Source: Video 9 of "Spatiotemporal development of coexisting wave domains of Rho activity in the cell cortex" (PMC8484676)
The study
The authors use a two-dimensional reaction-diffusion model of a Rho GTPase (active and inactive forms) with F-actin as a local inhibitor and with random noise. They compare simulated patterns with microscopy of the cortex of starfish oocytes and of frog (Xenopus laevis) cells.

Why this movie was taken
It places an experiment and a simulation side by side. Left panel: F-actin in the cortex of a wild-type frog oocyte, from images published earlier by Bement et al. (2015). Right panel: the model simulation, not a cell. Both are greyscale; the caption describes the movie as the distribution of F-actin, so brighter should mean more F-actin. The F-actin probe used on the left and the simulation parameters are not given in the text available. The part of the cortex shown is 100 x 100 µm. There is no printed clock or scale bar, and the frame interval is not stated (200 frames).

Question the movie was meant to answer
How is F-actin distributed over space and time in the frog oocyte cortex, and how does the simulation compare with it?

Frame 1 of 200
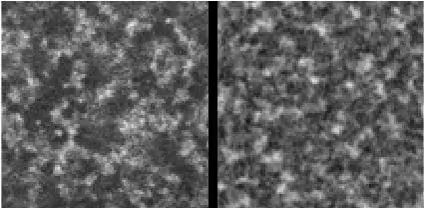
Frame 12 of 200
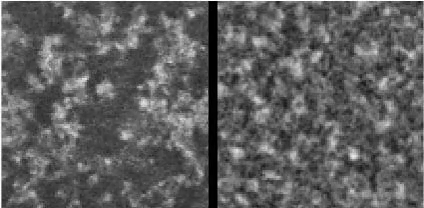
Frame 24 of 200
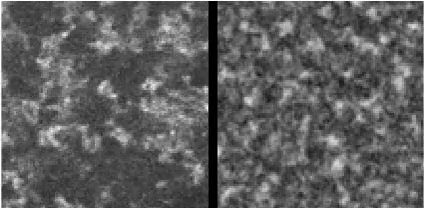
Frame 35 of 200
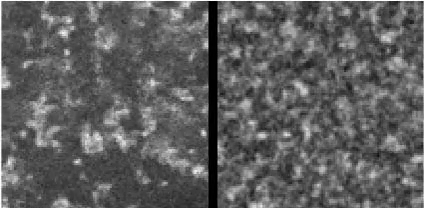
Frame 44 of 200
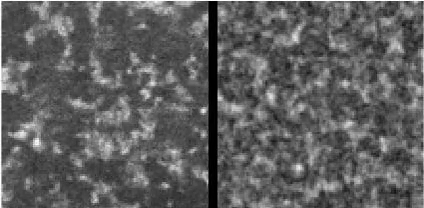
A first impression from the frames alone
The oocyte has a larger, changing level of organisation that the model lacks. Seen: the oocyte alternates between clusters with clearings (widest poor area about 12-24 µm) and fine, nearly continuous meshwork. The simulation keeps nearly the same texture, with its widest poor areas only 8-12 µm. Both show patchy local turnover. Inference: Rho self-activation, F-actin inhibition and uncorrelated noise at these parameters capture local firing but not whatever makes neighbouring regions fill or empty together. Candidates are a slowly varying GEF or GAP supply, a depleted shared pool of Rho or actin monomer, membrane tension, or spatially correlated noise.

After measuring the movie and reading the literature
Frog egg actin is patchier than its simulation
In one frog oocyte movie and one frog embryo-cell movie, F-actin fills and clears over wider areas, and with a more changeable texture, than in the simulation shown beside each; whether a retuned and rescaled version of the same model would close the gap was not tested.

One thing must come first: the test that would decide this, retuning the published model and correcting its length scale together, was not run. What follows is a measured mismatch, not a mechanism.

The frog oocyte cortex flickers with patches of F-actin. The authors reproduce this with a Rho-actin model driven by pixel-independent noise and report good agreement. The first reader saw broader clearings and sheets in the oocyte. The pixels bear that out in 2 of 2 frog pairs. In the oocyte, correlation length is 3.98 µm against 2.87 µm, with about three times the relative variation. The variance surviving 8 µm smoothing is 0.109 against 0.021. In the blastomere pair it is 0.147 against 0.012.

Several results shrink the effect. Enlarging the simulation 1.39 times closes about half of the gap, and removing smooth shading from the oocyte brings the ranges into overlap. Phase-randomised frames keep most of the hole size. Greater variability in time survives both corrections (CV 0.094 against about 0.03). Frames appear normalised singly and grow noisier late, so total F-actin cannot be read and part of the late meshwork may be weak signal.

I re-ran the published equations; the copy is close to the right panel but not identical. At the published length scale, 0 of 9 completed settings reached the oocyte's broad power or variability. But lowering basal activation to 0.20 brought the shape of the spatial and temporal autocorrelation nearer to the oocyte than the published setting, and I did not rescale that run. The same model with better values is therefore a strong rival.

Adding a slow, spatially correlated activation field made broad patches, but 0 of 3 strengths resembled the oocyte: patches were too large, too slow and not variable enough. This shows such a field can create patches, not that the cell uses one. The reader's shared Rho pool is already in the model. I withdraw an inference from turnover speed: broad and fine components decay in 12 and 9 frames in the oocyte, and 11 and 8 in the simulation, so timing does not separate the explanations.

The nearest paper opened already includes spatially correlated noise in a frog oocyte model. What remains new is a number for the mismatch in two movies. Supplementary Figs S8-S10, which show this experiment, could not be displayed, and the 2015 source of the images could not be read. The next steps are un-normalised images, more cells and a joint fit of parameters and scale.

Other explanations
- Same model with other parameters plus a corrected length scale: about 35%. For: the 1.39x stretch closes about half of the gap, and k0 0.20 fits the autocorrelation shapes better. Against: no setting exceeded CV 0.046, against 0.095. The combination was not tested.
- Uneven illumination, focus or cortex curvature: about 15% as the main cause. For: a static map (SD 4.2 vs 9.9 per frame at 6 µm), and quadratic detrending lowers V8/V1 to 0.067. Against: oocyte CV is unchanged, the excess survives temporal-mean removal, and it recurs in Video 8. Slow focus change cannot be excluded.
- Slow regional GEF/GAP supply: about 10%. For: correlated k0 creates broad patches. Against: 0 of 3 strengths, all with one memory (60 au) and one width (sigma 6 µm), matched the oocyte in size or timing. Other widths and memories were not tried.
- Depleted shared Rho pool: a conserved Rho pool is already in the model. My fixed-I variant went to a uniformly active state and tests nothing. An actin pool was not tested.
- Membrane tension, cortical flow, fast correlated noise: not tested. A steady apparent shift of about 0.2-0.3 pixel per frame was seen around frames 118-152.

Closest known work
- PMC9206115 (Michaud et al. 2022, passages opened) is the nearest. Same: frog oocyte cortex, Rho/F-actin model, and spatially correlated Gaussian noise already used as an ingredient; patchy activity beside dormant cortex is described. Differs: Ect2/RGA-3/4-driven immature oocytes. I found no test of correlated against uncorrelated noise on wild-type F-actin in the passages read. What is left as new is only the measured mismatch in these two side-by-side pairs.
- PMC8484676 (source, opened): same data and model, claims agreement.
- PMC4849138 (Bement et al. 2015, origin of the left panel): not in the open collection, not read; it may describe the patchiness.
- PMC4905281 and PMC10918254: abstract openings only, not opened.

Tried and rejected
- Unusual hole shape: mostly follows from the power spectrum (phase-randomised 17.1 vs 19.9 µm).
- Contrast or total-actin cycle: unreadable because frames appear normalised.
- Special rhythm of coarseness: not established.
- My earlier claim that fast turnover of the broad component points to a fast driver: withdrawn, because the simulation shows the same broad/fine ratio.
- Fixed inactive Rho: uniform state, uninformative.
- Not completed: k0 0.18 s2 1.1 and k0 0.28 s2 1.3 (a check returned nothing for them), a faster or narrower correlated field, and retuned plus rescaled model runs.

